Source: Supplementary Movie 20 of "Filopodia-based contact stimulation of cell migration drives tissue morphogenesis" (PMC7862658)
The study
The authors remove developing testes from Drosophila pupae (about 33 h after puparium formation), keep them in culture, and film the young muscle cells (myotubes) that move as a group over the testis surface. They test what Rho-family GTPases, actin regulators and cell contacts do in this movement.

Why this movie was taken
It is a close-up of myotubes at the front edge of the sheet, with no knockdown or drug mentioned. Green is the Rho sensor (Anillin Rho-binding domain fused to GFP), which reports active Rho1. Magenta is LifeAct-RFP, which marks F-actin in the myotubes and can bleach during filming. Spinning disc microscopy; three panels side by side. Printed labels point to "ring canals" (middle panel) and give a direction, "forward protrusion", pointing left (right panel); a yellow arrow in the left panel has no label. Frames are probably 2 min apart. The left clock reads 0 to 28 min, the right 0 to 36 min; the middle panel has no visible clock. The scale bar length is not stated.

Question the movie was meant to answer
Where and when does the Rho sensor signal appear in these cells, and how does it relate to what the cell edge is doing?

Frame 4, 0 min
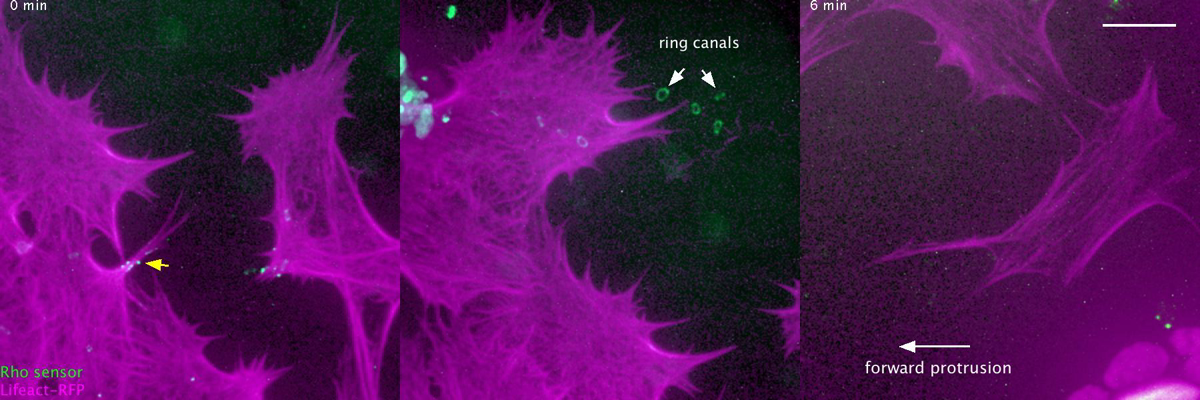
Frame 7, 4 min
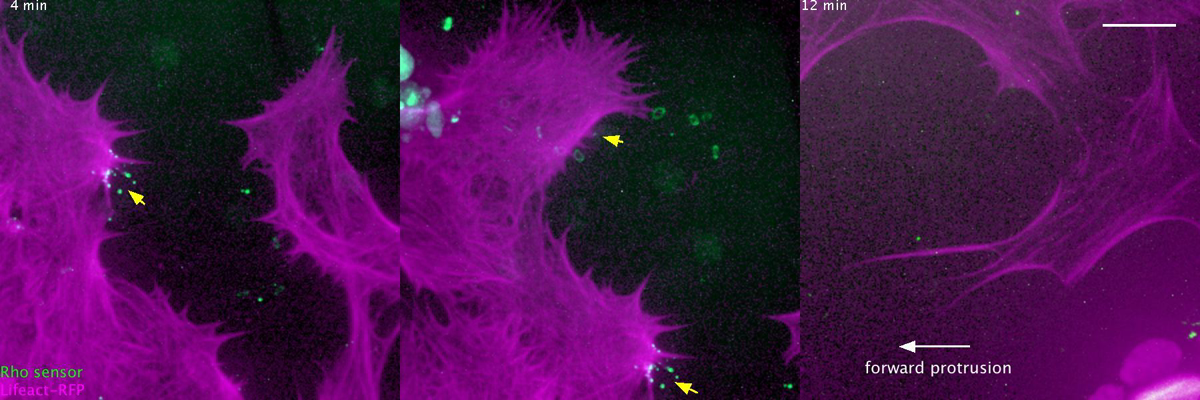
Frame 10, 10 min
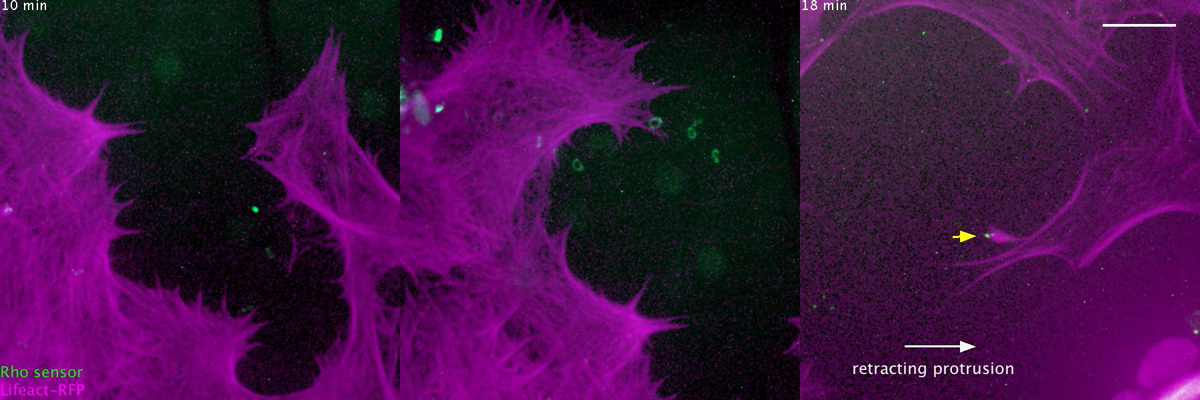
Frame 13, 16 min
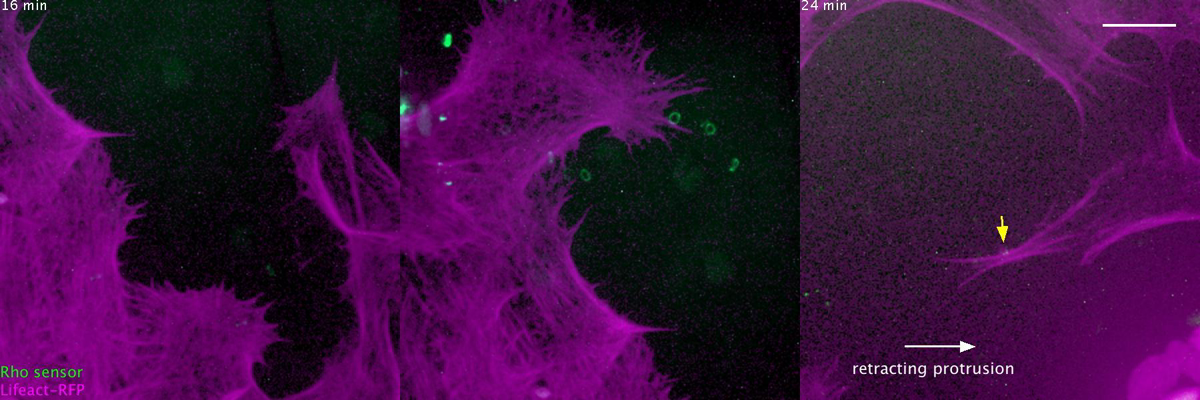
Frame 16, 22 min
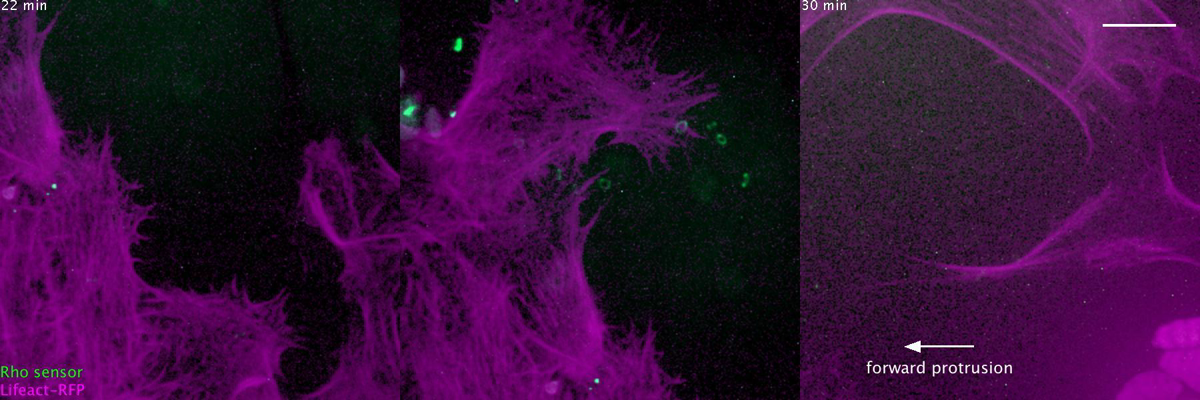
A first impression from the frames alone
The Rho-sensor cap is strongest in the slow phase of retraction, not the fast phase. Seen: the process is fully extended at 12 min on the right clock. The tip recedes fastest over 12-16 min, with only one punctum on it at 14 min. A compact sensor cap is present from 16 to 22 min, while the remaining F-actin club shortens more and more slowly. A trace is left at 24 min and none at 26 min. Inference: if Rho1 drove the fast collapse, sensor should peak before or during it. The late cap suggests instead that Rho1 consolidates or resorbs the stump, or that membrane crowding concentrates the sensor. It could also be residual sensor from a pulse too short for 2 min sampling. This timing goes beyond a simple 'Rho1 marks retraction' reading and helps separate cause from consequence.

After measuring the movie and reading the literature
Rho signal lasts through retraction, brightest near end
In one long finger of a fly testis muscle cell, a spot reporting active Rho1 is already bright at the end of the fastest pull-back and brightest just before the stump disappears; none of four other retracting edge regions in this movie peaked late, so this timing rests on a single event and its cause is untested.

Fast sampling, a membrane marker and a local Rho1 perturbation are what the causal claim needs; none is available here. What follows is timing, in one process, with four other edge regions for comparison.

The muscle cells that wrap the fly testis send out long processes and pull them back. The first reader saw that in one process the active-Rho1 sensor looked strongest after the fast part of retraction, and suggested Rho1 tidies up the stump.

The timing is partly right. The tip recedes by about 21, 64, 24, 11 and 5 pixels per 2 min from 12 to 22 min (last step estimated). The sensor cap peaks at 22 min and is nearly gone at 24 min in three measurements. But it already has 43-68% of its peak at 16 min, the frame closing the fastest step. The lone 14 min dot lies behind the tip, beside a hot pixel, and may be an off-cell dot. Lead, coincidence and lag cannot be separated.

Other retractions in the movie do not repeat the late peak: 0 of 4 regions. In a window of frames 6-10 around these events, sensor falls with the area lost at two edges (rank correlation 0.97 each, five serial frames) and less tightly at a third (0.80); at the fourth it peaks as the notch loses most area. This is not a general rule. Later, the middle lower edge lost as much area at frame 12 with little sensor, and a control edge lost up to 2569 pixels at frame 16 with none. Drift or LifeAct dimming may explain some of this, but that was not shown. The left bridge peaks before its largest loss, as a Rho1 trigger would.

My reading, at about 58%, is that sensor accompanies these retraction events until the remnant is gone, and that the late maximum in this one process is not a separate phase. Gathering of dots into a shrinking bulb could explain it; that is a guess. A true late Rho1 phase stays possible at about 12%.

The source paper reports this process as Rho1 activation synchronous with backward movement and lost on full retraction (Fig. 7b). By eye, the figure passes from movie frame 11 to frame 13 between its 14 and 16 min rows, leaving out the brightest cap. In fibroblasts RhoA also stays on during retraction, and in HT1080 cells it is high before retraction onset. What is left as new is one late maximum, unrepeated.

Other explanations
A. Real late Rho1 activation that resorbs the stump, fast collapse independent of Rho1: about 12%. For: 22 min peak in three measurements; whole stump lost in the next interval; negative step-cap rank correlations. Against: cap bright at 16 min; 0 of 4 other regions peak late.
B. Rho1 triggers the fast collapse in a pulse missed by 2 min sampling, the cap being residue: about 15%. For: left bridge sensor peaks at f6, before its largest loss f6-f7; the legend says the part retracts after the signal appears. Against: in the right panel the cap rises rather than decays after the fast step.
C. Crowding, folding or focus concentrates sensor with no change in activity: about 13%. For: the F-actin club rounds up while the cap grows; no membrane marker. Against: edges losing much area later, including the control edge (2569 px at f16), show almost no sensor, though none of these forms a comparable club. Not excluded.
D. Signal from underlying tissue or debris: about 2% for the cap, which moves with the tip; quite possible for the 14 min dot and detached dots. Methods list Ubi-Anillin.RBD-GFP, the legend says mef2-Gal4; labelled ring canals fit ubiquitous expression.

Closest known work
Nearest: PMC7862658 (source, opened): the same event, reported as synchronous with retraction. Left as new: only that in this 1 process the sensor maximum comes at the end, after the tip has slowed, which the figure does not show because that frame is absent.
PMC4766498, 2016 (passages opened): in fibroblasts RhoA reappears at the edge during stalling after PDGF protrusion and stays on during retraction. Same: activity persists through retraction. Different: FRET, broad edge, no terminal cap.
PMC8942371, 2022 (passages opened): RhoA-GTP high before retraction onset; Rac1-GTP peaks at maximal retraction speed, then speed declines. Same: RhoA linked to retraction. Different: HT1080 edges, much finer timing; no late RhoA cap in the passages read.
PMC5769643 (passages opened): myosin II light chain in filopodia and at ends of stretching testis myotubes; no live Rho sensor in the passages read.
The bleb/Rnd3/ROCK search gave no closer case; late RhoA return in retracting blebs is memory only, untested.

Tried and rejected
Hot pixels: fixed bright pixels exist, one beside the 14 min dot; masked (the mask was generous, 3021 px). Random-position null: cap exceeds the 95th percentile at f8-f13, but the f13 trace (1434) and f8 dot-sized signals lie within or near the null maxima. Repeated frames: left f1-f5 identical, middle near-identical, right all distinct. Clipping: green maximum 238 near the cap. Cap/LifeAct 0.15, 0.24, 0.17, 0.21, 0.30, 0.02 also peaks at f12, in favour of the first reader, but not trusted because of gamma and bleaching. An alternative tip measurement failed with an error; one script gave no output (rerun as). Middle-panel areas were contaminated by ring canals; a tighter notch was used. An earlier statement of mine that sensor-free loss is always small was wrong: a check has large sensor-free losses at f12-f16. Movie 21: long connecting processes after Rok or myosin inhibition, but 5 min steps and low magnification, collapse kinetics not measurable. Movie 3: LifeAct only, viewed, not measured.

